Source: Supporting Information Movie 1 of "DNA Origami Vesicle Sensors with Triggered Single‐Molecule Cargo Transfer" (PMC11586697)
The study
The authors build rectangular DNA origami sensors (70 × 100 nm) carrying cholesterol anchors that capture lipid vesicles, and test whether a dye-labelled DNA strand (the cargo) can be passed from the origami to a vesicle by toehold strand displacement. There are no cells: sensors are fixed by biotin to coated glass and incubated with DOPC vesicles, nominally 100 nm in the main experiments.

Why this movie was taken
It is part of the test of a displacer strand carrying a single cholesterol, filmed after the strand was added (1 nM in the paper). Imaging is TIRF. Magenta is the paper's colour for the red dye ATTO647N on the cargo strand; the donor dye ATTO542 on the origami, cyan in the paper, is not evident in the frames supplied. Single panel, 100 frames; frame interval not stated. Scale bar 5 µm.

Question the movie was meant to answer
How do the red cargo spots behave over time after the displacer strand is added, in position and in brightness?

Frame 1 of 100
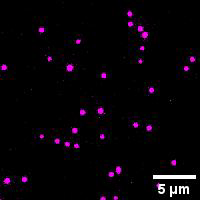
Each spot is most likely a single DNA origami sensor, or a few too close to resolve, reported by ATTO647N on its cargo strand. The 70 × 100 nm rectangle is held to the glass by biotin, and its cholesterol anchors insert into the bilayer of a DOPC vesicle, so a captured vesicle sits within the same diffraction-limited spot. The cargo is held on the origami by base pairing. A displacer strand should bind an exposed toehold, branch-migrate and free the cargo from its origami partner, while the displacer's single cholesterol presumably tethers the cargo to the membrane. The experiment asks whether that one anchor keeps the cargo there: a cargo that stays should remain as a fixed spot, whereas one that escapes should leave the TIRF field and its spot go dark. Bleaching would also darken a spot.

At this first frame, about thirty sensors still carry fluorescent cargo, scattered singly and in small groups with little signal between them, as expected for surface-bound rather than free dye. Their brightness varies, perhaps through different numbers of dyes or unresolved neighbours, as in one elongated spot. The vesicles are unlabelled here and no donor signal is evident, so this frame cannot show whether any cargo has already moved to a membrane.

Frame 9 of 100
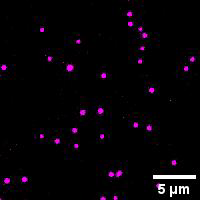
Most sensors keep their cargo fixed and bright, but one cargo spot in the lower pair wanders while its close neighbour stays put, which rules out stage drift. It keeps to one side of its partner, closing in by frames 4–6, moving out to about 1.1 µm at 8 and part of the way back at 9, a range of roughly 0.7 µm. That is more than cargo could travel around a nominally 100 nm vesicle, so the carrier itself is probably moving: a loosely held vesicle or sensor, or an unusually large vesicle. Its elongated shape, which I first put down to unresolved neighbours, now looks more like motion during the exposure.

One sensor in the short row to the left goes dark abruptly at the end, and two neighbours in the upper chain dim by frame 3 and stay dim. Abrupt loss fits bleaching, blinking or cargo escape, and partial loss suggests several dyes. Spots that stay put cannot tell us whether displacement has happened, because cargo moved onto the captured vesicle would remain within the same spot.

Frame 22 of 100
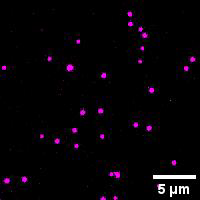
The roaming cargo stays confined, so something still tethers it to the glass. It keeps shifting beside its fixed neighbour, swinging to and fro and never more than about 1 µm away, and its outline smears and reshapes from frame to frame as if it moves appreciably within one exposure. My earlier preference for a moving carrier was too strong: single-cholesterol cargo diffusing over the membrane of an unusually large vesicle would also be confined like this, and would mean transfer had happened. A vesicle or sensor swinging on a partial attachment remains possible, and unlabelled vesicles cannot separate the two.

The isolated sensor at the upper left loses its cargo signal without moving first: it holds steady, is weak at frame 18 and is essentially gone by frame 20. Bleaching or cargo escape fits equally well. The sensor lost earlier in the left row stays dark, which argues against a brief blink. Nearly all other cargo remains fixed and bright, so there is no widespread release.

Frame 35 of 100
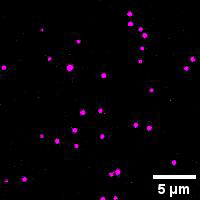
The sensors lose signal in steps and in place. The lone sensor on the right dims between frames 26 and 29 and then holds at the lower level. The one at the lower left weakens by frame 24 and is very faint by frame 35. Neither moves first. Partial loss suggests each spot carries several dyes, with some bleaching, entering a dark state or leaving with escaped cargo; brightness alone cannot separate these.

The isolated upper-left sensor, which I read as lost to bleaching or escape, shows a weak signal again at the same place by frame 35. At least some of its dye was therefore probably only dark, although rebinding of cargo is possible.

The roaming cargo swings out by about 1 µm at frame 26, merges with its fixed neighbour at frames 31 and 33, then separates again. It stays bright and confined, so its tether persists, but a large vesicle and a swinging carrier remain indistinguishable. No other cargo has begun to roam.

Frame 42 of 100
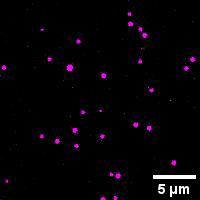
The cargo dyes switch off in steps and in place, and one sensor shows this can be reversible. The leftmost sensor of the short left row fades at frame 36, is dark at 37, returns at the same position by 39, weakens at 41 and is bright again at 42. Such rapid, repeated recovery fits ATTO647N entering and leaving a dark state, probably with very few active dyes, better than cargo escaping and rebinding.

Two central sensors drop to lasting lower levels, one at frame 36 and its neighbour at 37, consistent with partial loss from several dyes. At frame 42 the bright lower-left sensor goes dark and one in the upper chain nearly does; with one frame each, blinking, bleaching and escape remain open.

The roaming cargo stays bright and tethered. At frame 37 its signal spreads into an arc with two lobes about 0.6 µm apart, probably movement within one exposure; this still cannot separate a large vesicle from a swinging carrier.

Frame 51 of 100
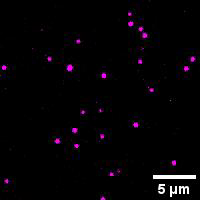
The roaming cargo loses most of its signal but apparently not its tether. Stretched but still bright at frame 43, it drops by nearly half at 44, shrinks again by 45 and is faint by 47; what remains is a weak, broken patch at 48 and 49, still beside its fixed neighbour at 51. Loss in stages suggests several dyes bleaching, going dark or leaving with escaped cargo, though a carrier rising out of the evanescent field would also dim. If the spot did carry several dyes, they mostly shifted together while bright, which tilts me toward a moving carrier: cargo strands diffusing independently over a large vesicle should blur into a patch.

Among the fixed sensors, the right one of the pair just right of centre fades in place from 44 and is gone at 50. The blinking left-row sensor dims at 43, returns at 45, then stays dark from 47. One at the lower edge vanishes at 50, and the isolated upper-left sensor, which had returned, fades again. The faint lower-left sensor brightens from 45 and by 47 is back to about half its starting level, favouring a reversible dark state there. Most cargo remains fixed and bright.

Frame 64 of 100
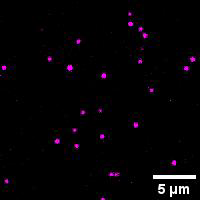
The roaming cargo remains tethered after losing most of its signal. Its weak, patchy spot lies about 0.9 µm from its fixed neighbour at frame 51, beside it at 55, drawn into a short arc at 57, out again at 60, and alongside at 64. Its signal fluctuates about twofold between frames, stronger at 55 and 64 for example, without regaining its early brightness. The fluctuation fits dyes blinking, a carrier moving up and down in the evanescent field, or light spread thin by motion within an exposure; the lasting loss is probably bleaching, a longer dark state or escaped cargo. With so little signal, its broken outline does not favour a swinging carrier over cargo spreading on a large vesicle.

The blinking left-row sensor, dark since 47, begins to return at 54, is bright in place at 55 and 57, weakens at 59–60 and is gone by 63; this strengthens the dark-state reading. A nearby sensor falls to about half at 56 and stays there, as does one at the lower edge at 52, consistent with partial loss from several dyes. The right sensor of the central pair, faint since 36, nearly vanishes at 58–61 and returns weakly. Most other cargo stays fixed and bright.

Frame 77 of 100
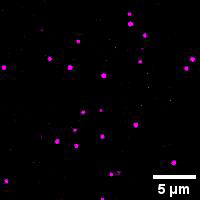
Two more sensors lose their cargo signal in place, while nearly all the others hold theirs. The lone sensor right of centre, already dimmed at 28, is dark by frame 66, and one in the upper chain persists to 70 but is dark at 71; neither returns by 77. Neither moves first, and this longer darkness fits bleaching or cargo escape better than a brief blink, without separating the two. The brightest sensor, left of centre, drops by at least a fifth at 71 and stays lower, and another upper-chain sensor dims at 74, both consistent with losing some of several dyes.

The roaming cargo is still tethered: a weak patch at 66, a compact spot about 1 µm from its fixed neighbour at 68, beside it at 71, and a faint, broken patch again by 73 and 77. The compact spot suggests the carrier can pause within an exposure, but one surviving dye lingering on a large vesicle could look the same. No other cargo roams, so mobility remains the exception, and fixed spots cannot show whether cargo transfer occurred.

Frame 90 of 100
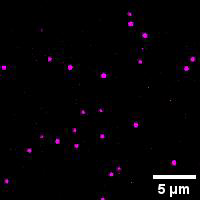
A second mobile cargo signal appears in the lower left, away from any sensor seen so far. It emerges at frame 80, is double at 81 with lobes about 0.5 µm apart, is single at 82 and 83, then shifts about 1.8 µm between 83 and 84 and holds still there through 90, within a few tens of nanometres. Free wandering followed by such a sharp stop suggests that cargo on a vesicle, or a loose origami, moved along the surface and was then caught by the glass or by a sensor without active dye. The double shape fits movement within one exposure. Alternatively, one carrier went dark and another lit up between 83 and 84; without vesicle or donor signal I cannot tell.

The original roaming cargo is still tethered: above its fixed neighbour at 81, below at 83, merged at 86, about 1.1 µm out at 90. One upper-left sensor dims at 83, recovers by 86 and is gone at 88, so at least the first dip was reversible. The upper-chain sensor that dimmed at 74 is brighter again from 81, and the leftmost left-row sensor regains a weak signal; both favour reversible dark states. Most other cargo stays fixed.

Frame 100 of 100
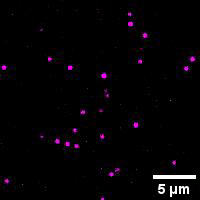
The second mobile cargo leaves its resting place and appears to travel through the sensor field, probably on a drifting vesicle or loose origami near the glass; free DNA would normally diffuse too fast to form such spots. The lower-left signal is dimmer and slightly displaced at frame 91 and gone at 92, so any capture was temporary. At 92 faint patches lie between that place and the central pair, a smear touches the pair's left sensor at 93, two spots lie just past it at 94, and a bright spot sits between the pair at 95 and 96. It is about 1.3 µm beyond the right sensor at 97, double at 98, and about 2 µm beyond at 100. The chain of positions favours one carrier over unrelated blinking, moving some 11 µm overall and fastest just after release, although the weak signal at 92 leaves its identity uncertain.

At 98 a signal also returns in the left row and persists, within about 0.04 µm of the sensor lost by 9. The travelling spot is elsewhere at that moment, so a dark dye recovering, or less likely fresh cargo binding, fits better than arrest of that carrier. The brightest sensor left of centre dims at 95–96 and recovers, consistent with a reversible dark state. The original roamer stays tethered. Most surviving cargo ends the movie fixed, with no sudden general release; vesicle transfer remains unproven.

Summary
Each sensor is a DNA origami rectangle held to glass by biotin. Its cholesterol anchors should capture a DOPC vesicle, while base pairing holds the ATTO647N cargo. The displacer should free the cargo and retain it on the membrane through one cholesterol.

About thirty cargo spots were visible at frame 1. Roughly two-thirds were still clearly visible at frame 100, nearly all where they began, though about six of these had fallen to roughly half their starting brightness. Total cargo signal fell by about 45%. Sensors dimmed in steps or went dark in place at different times from the first frames onward, and several recovered, which favours dark states over permanent loss in those cases.

One cargo spot in the lower pair roamed from the start. It stayed to one side of its fixed neighbour and within about 1.1 µm of it throughout, and lost most of its signal at 44–47. A second mobile signal appeared in the lower left at 80, shifted about 1.8 µm between 83 and 84, rested until 90–91, and then probably travelled past the central pair by 100. The left-row signal that returned at 98 sits where a sensor was lost by 9, so recovery is likelier than a newly arrested carrier.

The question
Partly answered. Position is clear: most cargo stays fixed (compare frames 1, 22, 51, 77 and 100), one spot roams within a confined area, and a transient carrier travels late. Brightness is also clear in outline: many spots hold, others fall stepwise or blink without moving first, and there is no synchronous release. The brightest spots are clipped in display, so small losses in them could be missed.

The movie does not show whether the displacer transferred cargo. Before and after transfer to a nominally 100 nm vesicle, cargo would occupy the same diffraction-limited spot. No vesicle or donor signal, pre-addition frames or no-displacer control is available here. The companion film, probably the two-cholesterol displacer, loses a similar share of its signal (about 40%) and has several restless spots, so neither darkening nor roaming is peculiar to this movie. The roamer could be transferred cargo on a large vesicle or a swinging carrier. Permanent losses could be bleaching or escape.

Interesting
1. Sensors recover in place after very different dark periods: a few frames in the leftmost left-row sensor (36–42), and about ninety in another sensor of the same row (lost by 9, back at 98 within about 0.04 µm). I am fairly confident of a dye dark state for the first, less so for the second, where fresh cargo could have bound. Changing laser power or photostabilising buffer should alter blinking but not rebinding.

2. The roamer stays confined even while dim. It may be a carrier on a flexible or partial attachment, or cargo diffusing on a large vesicle. Confinement is certain, its cause is not. Labelling membrane and origami in separate colours, and varying vesicle size, would distinguish them.

3. Cargo appears to stop and travel on again (80–100), possibly on a vesicle that could exchange between sensors. I am fairly confident of movement and moderately so that one carrier made the whole path, since faint patches at 92 bridge its two parts; what the carrier is remains unknown. Faster tracking with labelled vesicles, with and without displacer, would test this.

